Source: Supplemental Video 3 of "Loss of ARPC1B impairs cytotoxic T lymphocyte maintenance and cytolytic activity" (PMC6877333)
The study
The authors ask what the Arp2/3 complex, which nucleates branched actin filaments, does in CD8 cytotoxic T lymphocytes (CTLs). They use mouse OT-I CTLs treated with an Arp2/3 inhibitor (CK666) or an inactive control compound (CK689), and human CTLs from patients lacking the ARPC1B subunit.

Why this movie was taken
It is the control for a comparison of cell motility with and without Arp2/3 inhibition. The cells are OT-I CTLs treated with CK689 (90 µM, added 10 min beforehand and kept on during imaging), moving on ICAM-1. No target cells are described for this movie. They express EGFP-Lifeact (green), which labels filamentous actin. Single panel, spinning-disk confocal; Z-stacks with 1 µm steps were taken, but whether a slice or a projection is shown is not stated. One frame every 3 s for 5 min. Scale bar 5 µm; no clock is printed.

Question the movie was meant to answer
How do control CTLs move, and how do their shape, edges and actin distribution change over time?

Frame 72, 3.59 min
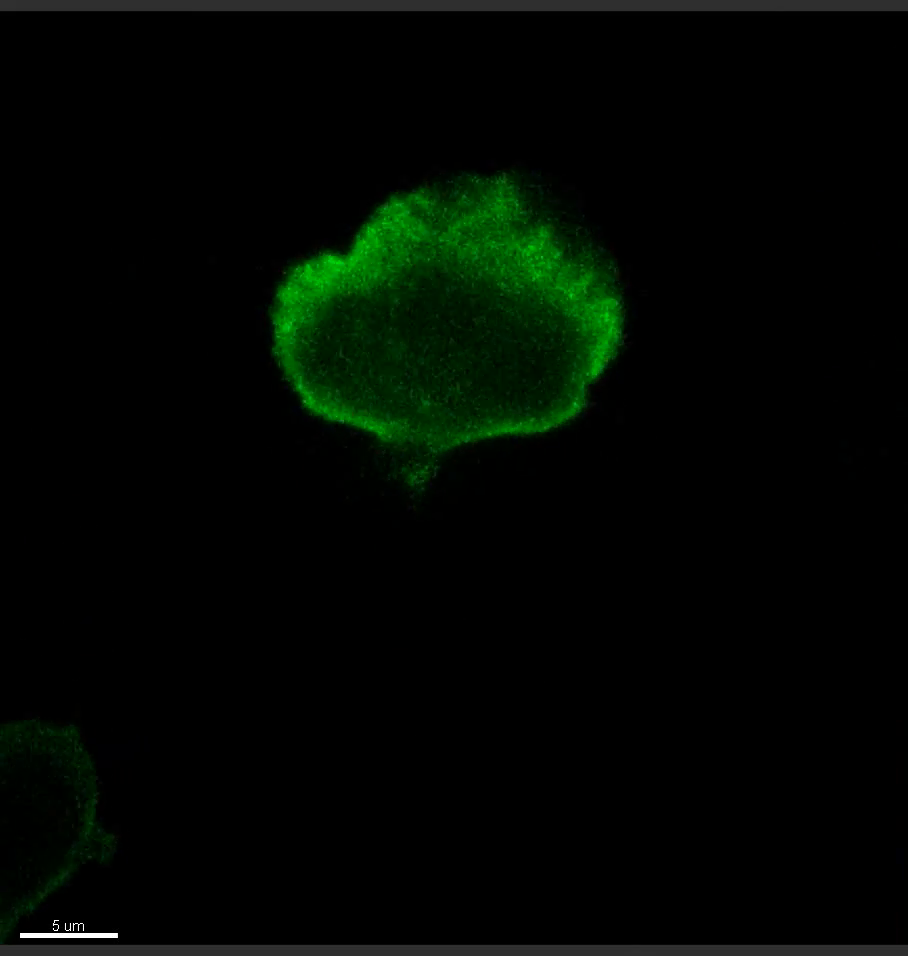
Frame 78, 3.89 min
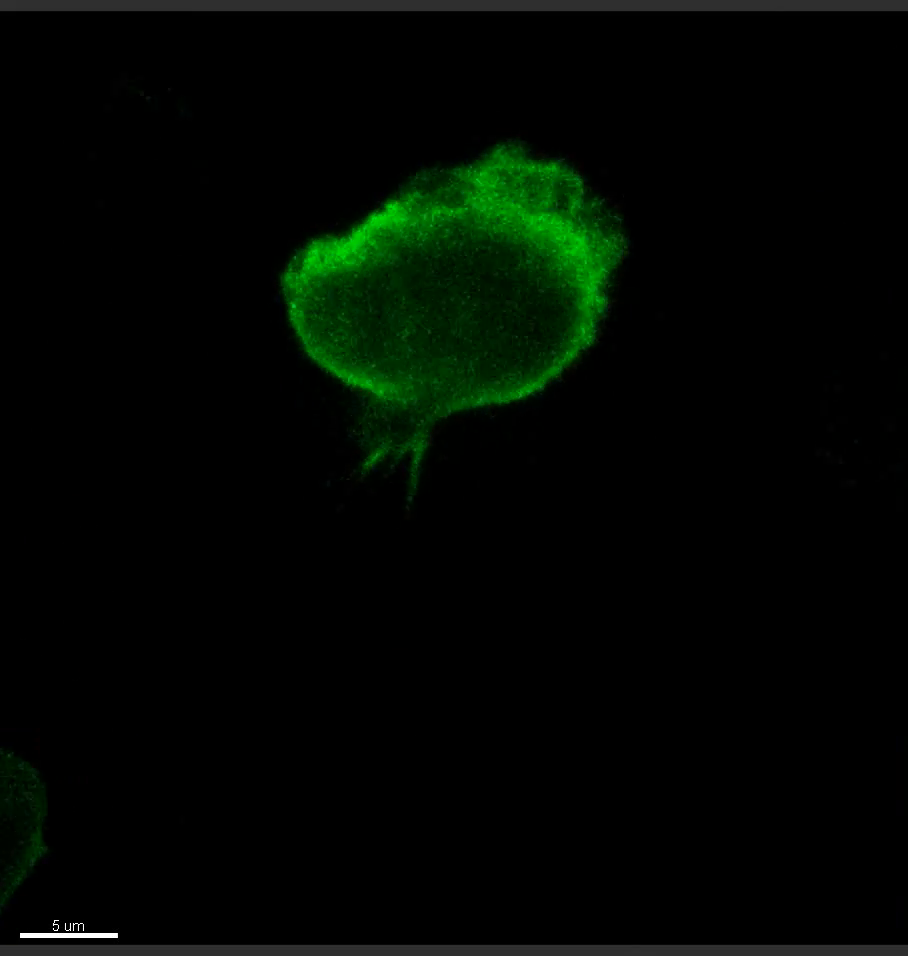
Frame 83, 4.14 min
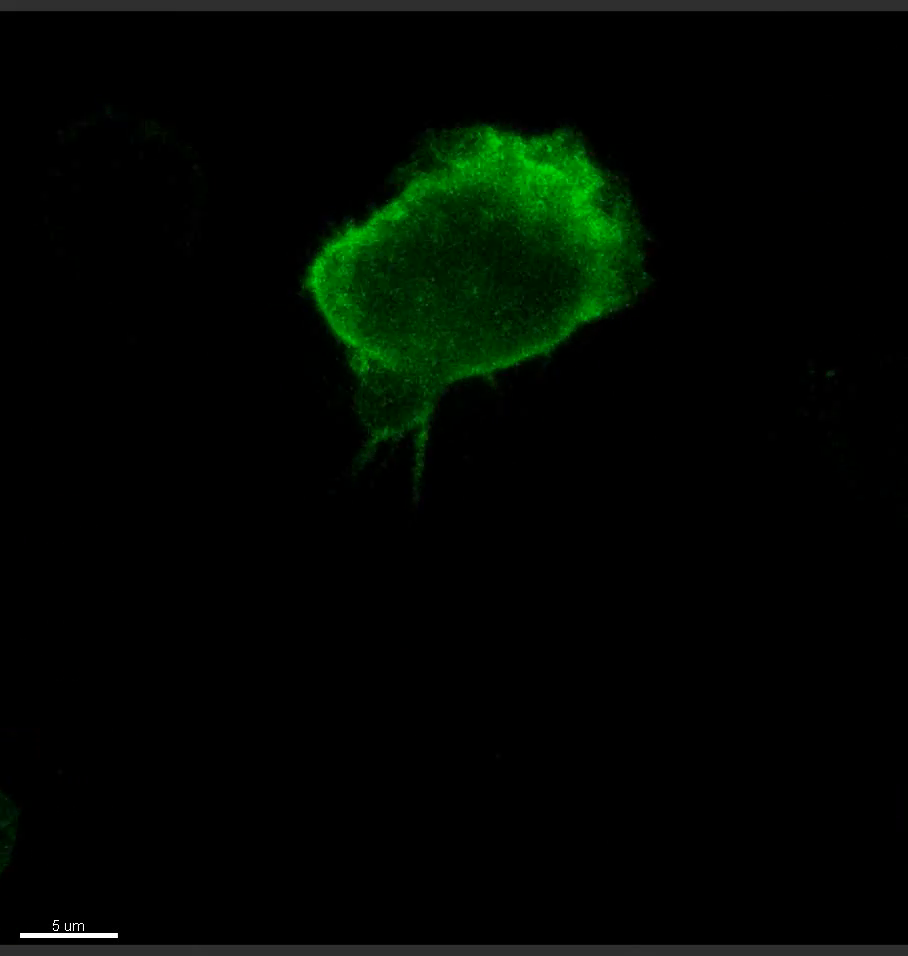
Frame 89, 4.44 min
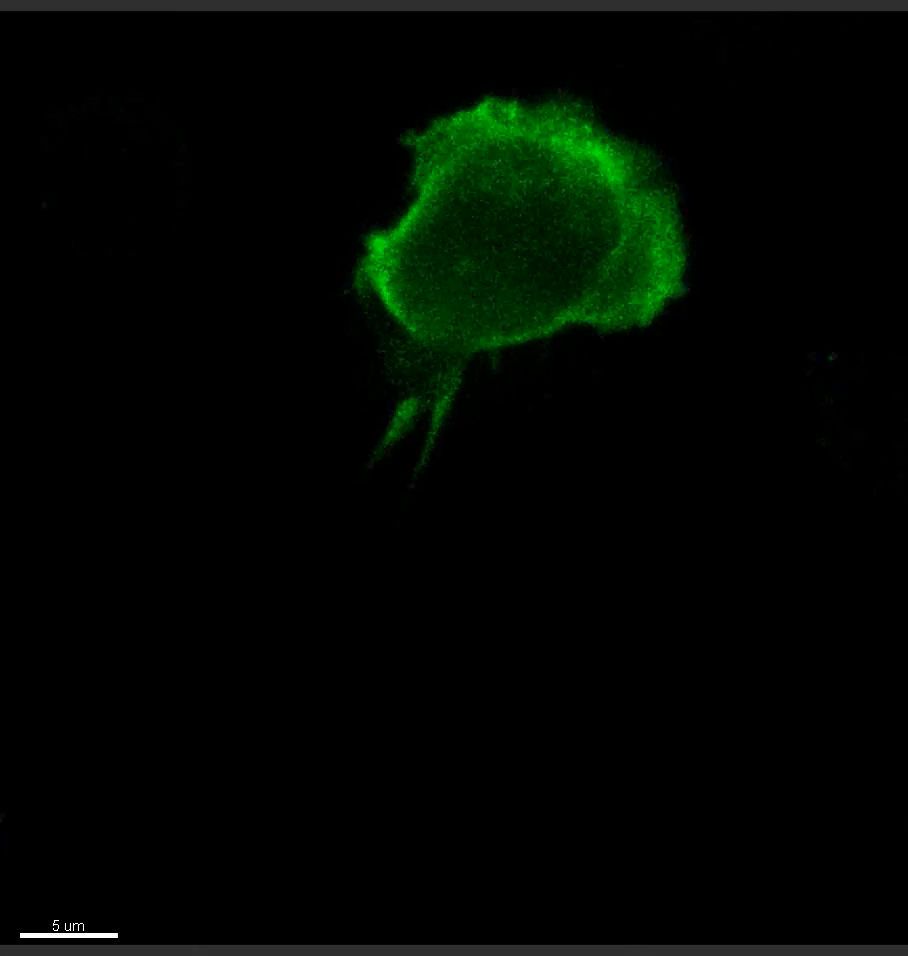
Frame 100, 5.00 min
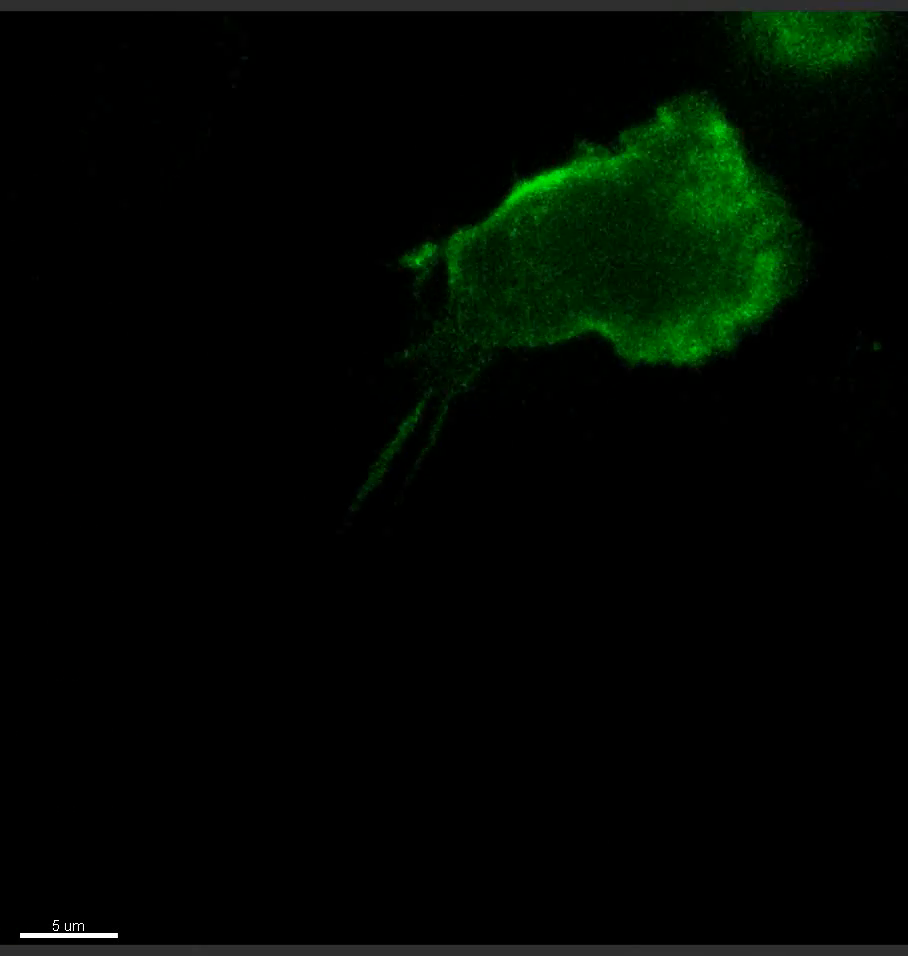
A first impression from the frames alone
Two-step turning: the lamellipodium deepens ahead of a closed cortical arc, which then dissolves and lets the body through. Seen: a sheet more than 3 µm deep forms outside a sharp F-actin arc bounding the actin-poor interior (clear at 4.39-4.70 min). After about 4.75 min the arc vanishes and the interior moves into the sheet. A similar old cortical line persists inside the first side lamellipodium at 0.71-0.81 min and is also lost, so the sequence repeats. Inference: the old cortex may act as a gate holding the nucleus back until it is disassembled or severed, separating protrusion from body translocation.

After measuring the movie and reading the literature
Old actin edge lingers inside new protrusion
In one killer T cell, two new side protrusions ran ahead while the old actin edge stayed behind as an internal line for roughly half a minute; in the one turn measured, the actin-poor cell interior advanced as that line faded.

What could not be tested comes first. The movie has no nuclear dye, no membrane dye and no stated slice or projection, and nothing was ablated. So whether the internal line holds the cell body back is unknown.

What is seen is real. A T cell that turns must push out a new side and then bring its bulky body round. In this control cell, during the second turn, an actin-rich sheet grows on the right flank while a bright line stays inside it, enclosing the rounded, actin-poor body. Kymographs show the line continuous with the cell's own outer edge moments earlier, so it is best read as old cortex left behind.

The outer edge advances steadily at about 0.15 µm/s. The median front of the dark interior creeps at about 0.05 µm/s in frames 86-93, then moves at about 0.16 in frames 94-100, as the line fades from 46 to 17 grey levels above the interior (frames 88 to 97). A separate line scan agrees. Image intensity is flat, so this is not bleaching.

An earlier protrusion of the same cell also leaves an old ridge that fades while actin builds under the new edge. So the retained edge is seen in 2 of 2 protrusions examined, in one cell; the stall and advance in one turn. The earlier event resembles a bleb, although the paper assigns blebs to inhibited cells; an out-of-focus sheet could look similar.

Several measurements go against a gate. The dark region's centroid moved before the line was lost. One of five rays barely changed speed, and two more rose only slightly with failed detection at frame 99. The first line drifted outward rather than holding still. The fading was gradual. The interior also rounded, so the line might be the side wall of a tall body.

None of four other movies clearly shows the full sequence, but they differ in task, drug or frame rate. The paper's text, Figure 3D and supplement report ruffling and speed only.

The nearest paper opened describes the actin scar of Dictyostelium blebs, old cortex left behind and then degraded. Eight title-and-abstract searches did not bring up an old edge retained inside a turning T cell's lamellipodium; that is a limited search. I judge this a real observation in one cell, a new case of a known kind, with its mechanism open.

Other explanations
1. Geometry: the arc is the side wall of a tall rounded body above a flat sheet and vanishes on flattening or sliding. For: slice or projection is not stated; the interior rounds (eccentricity 0.88 at frame 88, 0.69 at 95, 0.58 at 99). Against: retraction fibres and rear cortex stay sharp to frame 100, so whole-field refocus is unlikely; body flattening is not excluded. About 30%.

2. Perinuclear actin, or cytoplasm squeezed at the nucleus. For: the dark disc lies against the arc, with brighter cytoplasm on its other side. Against: continuity with the former edge. About 10%.

3. Threshold artefact: a fading ridge moves the measured front by itself. It may add to the speed-up. Against it as the whole effect: at frame 100 places once outside the arc are as dark as the interior.

4. Bleaching: rejected, mean intensity flat.

5. Bleb or lamellipodium: turn 1 is bleb-like (fast, actin-poor, recoated); turn 2 is a bright, steadily advancing sheet. A dim out-of-focus sheet could mimic turn 1.

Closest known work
Nearest: PMC9037949 (opened by passages): Dictyostelium blebs under agarose; the old cortex ('actin scar') is left behind and disintegrates while a new cortex forms under the advanced membrane. Same: old actin edge left inside, then lost. Left as new: seeing it in one turning mouse CTL, once inside a bright sheet, with the interior advancing as it fades.

PMC12699424 (not opened; abstract): bleb model in which the old cortex is completely degraded.

PMC7028084 (opened): mouse OT-I CTLs bleb after Arp3 knockdown, controls use lamellipodia; no retained arc in passages read.

PMC12307229 (opened): central F-actin pool between front and nucleus in confined dendritic cells, also in activated T cells; a confinement-induced pool, not an old edge.

PMC4796365 (opened): Arp2/3 perinuclear actin helps dendritic-cell nuclei pass constrictions.

PMC3989058 (opened): bleb review; cells may form blebs and lamellipodia together.

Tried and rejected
Circle fitting of the dark disc failed: clipped bright cortex dominated and radius and centre jumped; not used. Polar ridge detection around a moving centre switched to the outer edge in early and late frames; replaced by lab-fixed rays. A check stopped with an error after its first line; only 'right' is used. Ray fronts are noisy late and two fail at frame 99, so the median speed change is approximate. Interior advance in the first turn was not measured.

